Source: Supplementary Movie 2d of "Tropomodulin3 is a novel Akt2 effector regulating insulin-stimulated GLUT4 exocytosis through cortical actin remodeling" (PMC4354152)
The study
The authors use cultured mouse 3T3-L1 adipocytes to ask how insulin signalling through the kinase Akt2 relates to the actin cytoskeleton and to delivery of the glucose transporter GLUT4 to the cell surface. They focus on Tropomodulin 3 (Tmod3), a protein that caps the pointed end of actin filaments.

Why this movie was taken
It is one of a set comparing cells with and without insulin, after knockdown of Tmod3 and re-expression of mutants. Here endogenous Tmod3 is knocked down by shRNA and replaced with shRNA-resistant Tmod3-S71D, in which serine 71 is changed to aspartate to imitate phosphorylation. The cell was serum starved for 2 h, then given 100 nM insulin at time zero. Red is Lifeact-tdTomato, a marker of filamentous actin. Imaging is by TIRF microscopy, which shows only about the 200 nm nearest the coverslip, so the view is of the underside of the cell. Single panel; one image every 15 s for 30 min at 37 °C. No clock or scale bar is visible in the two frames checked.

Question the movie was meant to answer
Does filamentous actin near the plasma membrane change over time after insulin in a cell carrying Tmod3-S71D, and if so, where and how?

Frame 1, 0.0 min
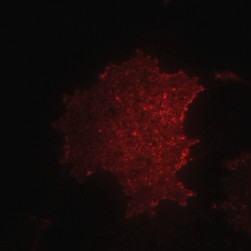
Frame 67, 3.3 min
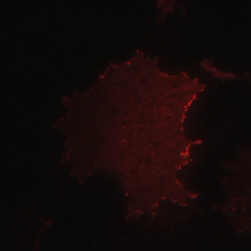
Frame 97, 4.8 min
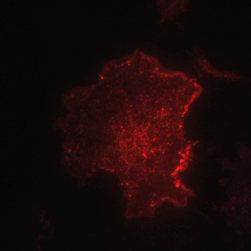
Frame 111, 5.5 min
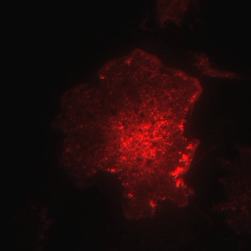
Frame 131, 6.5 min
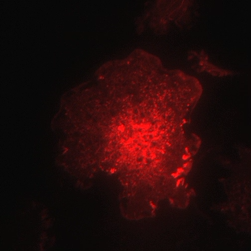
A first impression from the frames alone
The cell strips almost all punctate F-actin from its base about 2–3 min after insulin, then rebuilds it. Lifeact puncta fill the base to about 2 min, thin to a few foci at 2.6 min and are essentially absent at 3.3–3.4 min, leaving a smooth haze. New puncta are visible by 4.2 min. The margin beads stay sharp and the footprint hardly changes. The background predicts a change in actin, not near-complete loss first. Inference: severing or depolymerisation may free monomers and ends for the next network. If S71D weakens pointed-end capping, old filaments could be easier to lose, though the earlier summary notes a similar later loss in an insulin-treated control cell. A coordinated lift of the central membrane out of the evanescent field remains the main alternative.

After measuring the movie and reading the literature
Actin dots beneath a fat cell briefly vanish
In one fat cell, most bright actin dots on the underside fade about two to three minutes into the insulin movie and return within about two more minutes while the rim stays sharp, but whether the actin is taken apart or the cell's middle briefly lifts off the glass cannot be told.

The test that would settle the cause, a membrane marker in TIRF with matched epifluorescence, does not exist here, and the best pixel substitute came out neutral. What follows is one cell.

The observation holds. The base of this adipocyte starts covered in Lifeact dots; between about 2 and 3.5 min most fade, leaving a haze with small dark holes. Spots fall from about 97 to 28 and return to about 94. Fine contrast drops from 9.35 to 2.88 and is back at 8.3 by 4.8 min. The rim stays sharp and its beads brighten.

Whole-field defocus and simple uniform dimming fail: the first would halve rim sharpness, the second would leave relative contrast near 0.092-0.096 rather than 0.059. Two explanations remain close. In one, basal filaments disassemble and a rim and central network follow. In the other, the middle of the cell lifts while the margin stays attached and non-evanescent light adds haze. Dots and dark gaps chosen beforehand lost contrast to about 0.60 and 0.57 of that expected from ordinary turnover; lift plus haze predicts 0.62 and 0.59. Disappearing dots would also shallow the gaps, so this does not refute disassembly. The old pattern persisted while dim, and the later change of pattern lies near the low end of normal turnover. Uneven dot fading proved ordinary. The haze also halved. I put disassembly at 45% and lift with haze at 40%.

Repeats are lacking. None of five other movies shows a clear case. Scr+insulin dips near 8.4 min, but its rim softens too and mild blur reproduces it. Two mocks and S71A+insulin lack it; Tmod3 knockdown shows a shallow dip. One cell per condition cannot establish insulin dependence or a Tmod3 effect. Weakened capping by S71D is unsupported; the paper measures reduced G-actin binding.

The paper plots a small peripheral dip at 3-4 min (Supp. Fig. 4c) without discussing it; the averaged ventral trace of 8-17 cells is flat until about 4 min, so this is unusual or unsynchronised. Fig. 5b skips it. The authors ascribe peripheral oscillations that return to baseline to membrane movement.

The nearest known behaviour is calcium-mediated actin reset (PMC5140269). Mast cells (PMC6405992) also lose and rebuild basal actin, with the lift control missing here. I found no report in insulin-treated adipocytes in the open papers searched. Severing and monomer recycling are inference only.

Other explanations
1. Lift of the interior with the margin attached, plus non-evanescent haze, about 40%. For: mean and floor fall together; dots and gaps lose contrast in the predicted proportion; old pattern persists while dim. Against: needs about two fifths of the remaining signal to be smooth haze; rim polymerises at the same time; pattern changes by 3.8-4.8 min, though only near the low end of normal turnover. The paper itself says peripheral oscillations returning to baseline usually reflect mere membrane movement.
2. Whole-field focus, drift or laser change alone, about 7%. For: slow intensity oscillations occur in several movies. Against: sharp, brightening rim; stable background; top neighbour brightens.
3. Spontaneous cortical fluctuation unrelated to insulin: overlaps 1 and the leading reading; it concerns the trigger. Two mock cells lack it, but one cell each cannot exclude it.
4. Calcium-mediated actin reset, or a response to adding medium: a possible route within the leading reading; no calcium readout or vehicle-addition movie.
5. S71D-specific loss of filament capping, under 5%. Absent in S71D mock; no second S71D+insulin cell.
6. Repeated frames, bleaching, saturation, scaling, under 3%. Each image is repeated in the file but about 136 are distinct; the event spans many and recovers; 0-5 saturated pixels in frames 37-97.

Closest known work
Nearest: PMC5140269 (calcium-mediated actin reset, opened as passages). Same: transient loss of cortical actin after an acute cue, reversal in minutes, later protrusions, one basal TIRF example. Differs: calcium, shear, ATP or laser cue; actin forms at the ER; no insulin or adipocyte in the passages read.
PMC6405992 (mast cells, opened as passages). Same: basal Lifeact lost then rebuilt under TIRF. Differs: slow travelling wave in spreading cells, and a z-stack check against membrane lift, which is missing here.
PMC4354152 (source, opened): plots a peripheral dip, not discussed.
PMC5505869 and PMC3206032 (search abstracts only): disassembly feeds monomer for growth; ventral actin waves.
Left as new, if real: the loss-then-rebuild sequence in one insulin-treated adipocyte.

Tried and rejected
Withdrawn after controls: uneven dot fading as evidence against lift (within ordinary spread); "largely new" pattern (near the low end of ordinary turnover); Scr+insulin as a repeat (blur reproduces it); sharp holes as evidence against stray haze (unbiased choice does not support it). No travelling front: half-loss spans only 2.5-3.0 min. The right neighbour's texture fell gradually (3.7 -> 2.4), not counted. Late Scr dips at high intensity not relied on. Not testable: membrane marker, epifluorescence, vehicle addition, more S71D cells. The latrunculin and Akt2 movies were not opened (five-movie limit).

